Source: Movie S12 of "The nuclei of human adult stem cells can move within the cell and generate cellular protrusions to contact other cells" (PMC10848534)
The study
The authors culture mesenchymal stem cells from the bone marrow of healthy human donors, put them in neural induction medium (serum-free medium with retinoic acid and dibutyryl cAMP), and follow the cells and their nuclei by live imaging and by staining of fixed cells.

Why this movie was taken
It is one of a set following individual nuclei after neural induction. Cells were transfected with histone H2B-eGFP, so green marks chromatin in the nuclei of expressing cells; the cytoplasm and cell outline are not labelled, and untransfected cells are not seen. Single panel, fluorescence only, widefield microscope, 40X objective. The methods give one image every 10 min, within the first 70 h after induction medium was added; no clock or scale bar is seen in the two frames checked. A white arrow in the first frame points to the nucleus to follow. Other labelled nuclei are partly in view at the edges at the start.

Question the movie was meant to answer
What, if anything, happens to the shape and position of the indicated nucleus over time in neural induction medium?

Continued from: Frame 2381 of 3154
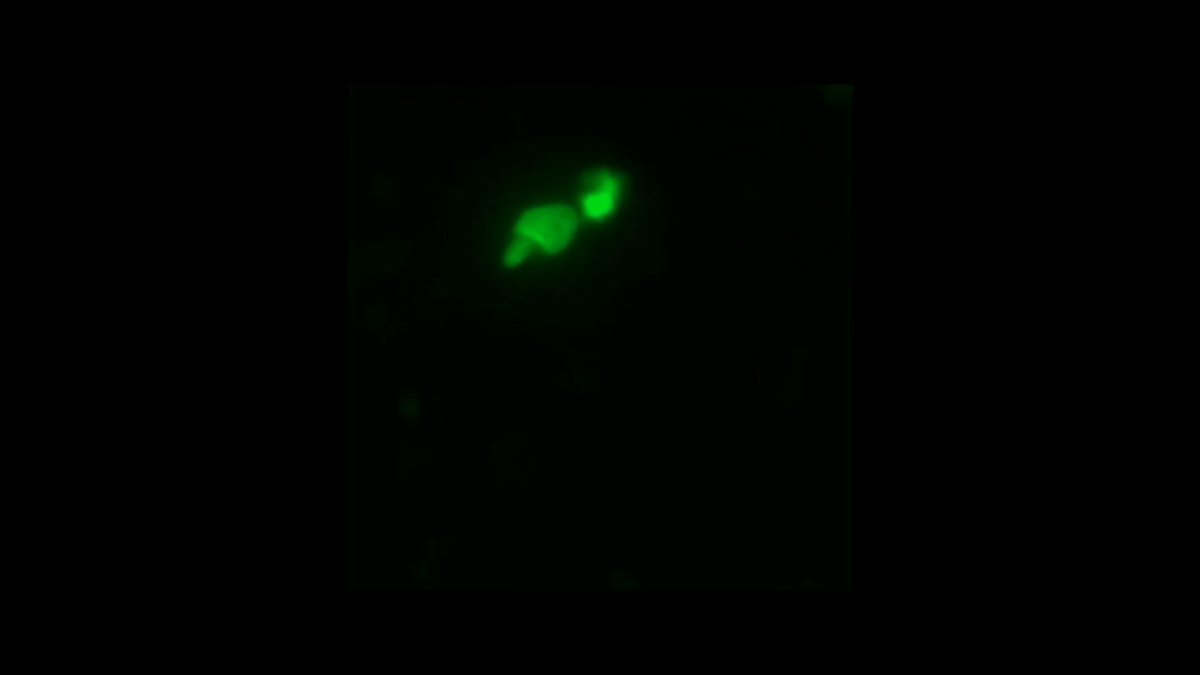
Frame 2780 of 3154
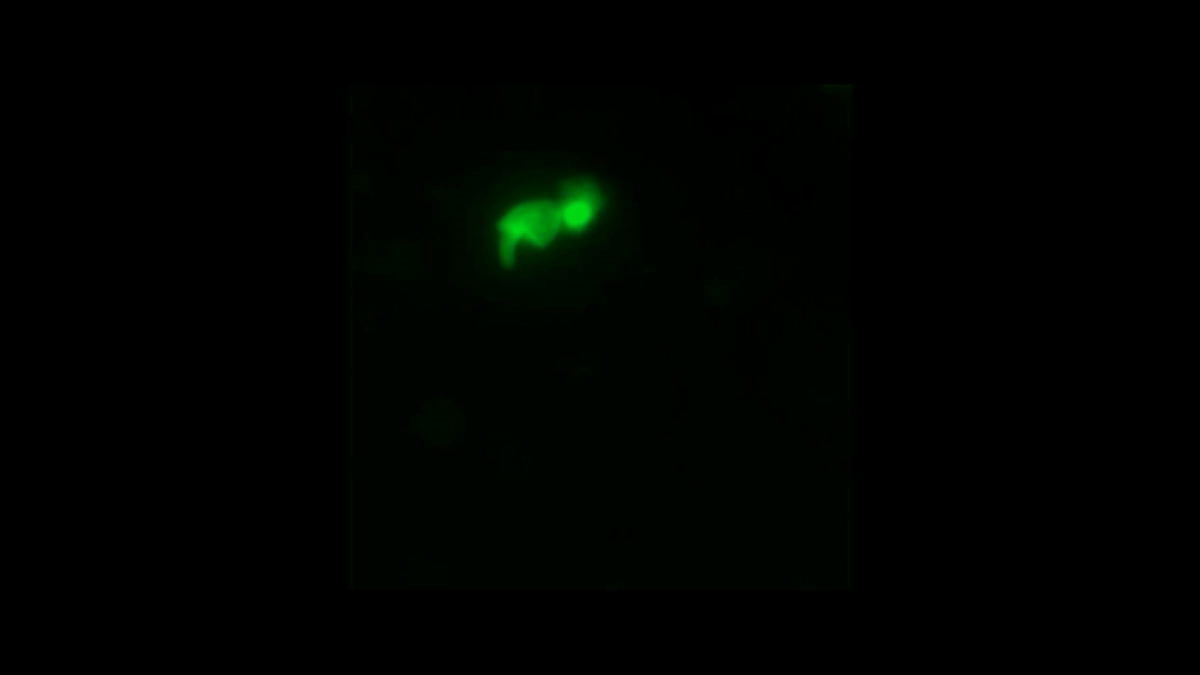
The marked cell is folding its interphase nucleus back into a hook, so the open, tailed shape was temporary. Over roughly 9 h the small lobe first swings outward and lengthens as the large lobe narrows, then returns in uneven steps by some 50-60 degrees to hang below the large lobe's outer corner. The step on the outer flank smooths and that corner sharpens, while the bright crease gathers into a patch at the hinge, probably folded lamina or thicker chromatin. Recovery of a shape held hours earlier supports a persistent crease repeatedly bent by cytoskeletal load, though rolling could mimic some of this. The lobes stay joined, without mitotic condensation or fragmentation.

The saturated neighbour closes the gap early and remains touching or overlapping the large lobe, its core rounding beneath a hazy cap. Compaction in a rounded or dying cell is possible. The apparent bridge is probably overlap or glare; since the two approached separately, they are not daughter nuclei of this one. Contact precedes the return swing, so indirect mechanical influence cannot be excluded.

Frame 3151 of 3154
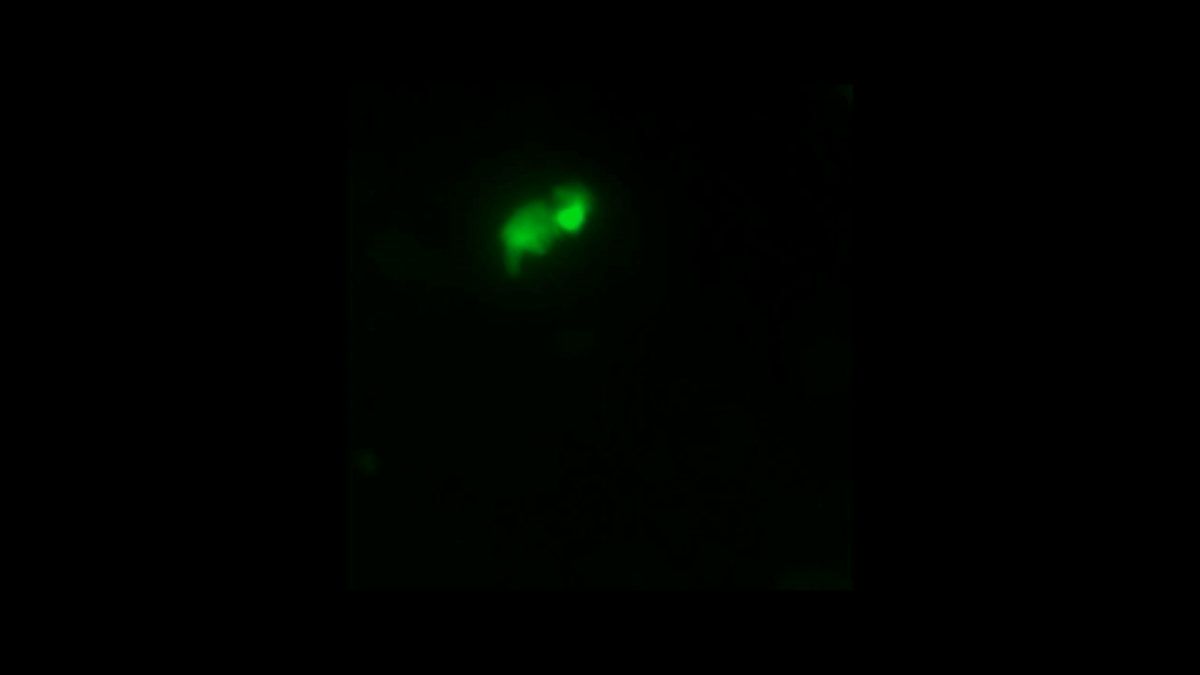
The marked cell keeps its interphase nucleus hooked through roughly the last 8 h, still flexing it at the hinge. The small lobe swings outward by about 30 degrees within the first 1.5 h, straightening the nucleus, then returns unevenly to hang below the large lobe. Meanwhile the sharp crease along the large lobe's base gathers into a broad bright patch near the hinge, and the large lobe becomes more compact. Folded lamina and thickened chromatin under shifting cytoskeletal load could explain this, but the final blur suggests that the nucleus also tilts or rises.

The saturated neighbour's core becomes wedge-shaped under a sharper, hooked cap, and a dim gap reopens beside the large lobe, supporting overlap or glare rather than a chromatin bridge. Whether that cell is rounded or dying remains unresolved.

The marked nucleus thus ends lobed but undivided, without mitotic condensation or fragmentation. Its repeated turning, pinching and partial reversal show ongoing nuclear remodelling; without an untreated comparison or cytoskeletal labels, this movie alone cannot assign it to induction or a particular force.

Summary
The marked stem cell repeatedly reshapes one interphase nucleus. Nuclei in spread cells are flattened, motors position them, and lamina and chromatin resist. Times are estimates from about 7.5 movie frames per 10-min image, giving 70 h in all.

Over the first 2.5 h, the smooth oval narrows, creases and briefly bends, losing about a quarter of its projected area. By about 8 h a notch has pinched it into two unequal lobes joined by a chromatin-filled neck, and the area is down by over a third; it reaches about half by 42 h. The lobes swing around each other at 8-10 h, stay joined to about 18 h, and turn by nearly 90 degrees by 27 h, mostly within 3 h. By 34 h the neck has stretched and shortened, and at 37-38 h the waist broadens into a one-sided hook. The hook opens at about 52 h, refolds by 62 h and persists to the end.

Shifting cytoskeletal load acting on a creased lamina probably explains this, although tilting contributes uncertainty. No mitotic condensation, fragmentation or separation of the lobes is seen.

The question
The movie answers this clearly for shape and partly for position. The indicated nucleus changes from a smooth oval (frame 1) to a rod (106), two joined lobes (344) and a hook (1919), and it is still lobed, though blurred, at the end (3151). Its parts also reorient, most strongly between frames 820 and 1219.

It ends a little over one original nuclear length from where it began. Some of that is probably drift, and the unlabelled cell outline means we cannot separate movement within the cell from movement of the whole cell. In the study's uninduced movie, one labelled nucleus turns but stays a smooth oval for 20 h, which fits a role for induction. With one cell each and no neural marker, this movie alone cannot show that induction caused these changes or that the cell became neural.

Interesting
1. The nucleus gradually loses about half its projected area as it becomes lobed. In another induced cell of this study, seen in phase contrast, the nucleus halves its area as the cell rounds up and later becomes lobed. In other rounded cells, excess lamina is stored in folds, which allows many nuclear shapes (PMC10308086), so rounding is my best guess here. I am sure of the smaller area, but not of its cause. Confocal volume measurements with live membrane and lamin labels would test it.

2. The waist survives large turns, and the hook returns after opening. A lasting lamina crease could act as a hinge for motors or actomyosin. The recurrence is clear, but the hinge is a guess. Imaging lamin A/C in three dimensions while inhibiting myosin II or dynein, or disrupting the nucleus-cytoskeleton linkers, would separate structure from force.

3. Two neighbours condense their nuclei quickly: the opposite nucleus at about 31 h, in roughly half an hour, and the rod's nucleus at 37-38 h, in about an hour. The rod's nucleus had earlier notched (by about 9 h) and recovered (by 12 h). Each neighbour's chromatin turns coarse, then saturated and compact, and no division follows in view. I am confident of the condensation, but not whether the cells are rounding up or dying. A membrane label and a live caspase reporter would help.

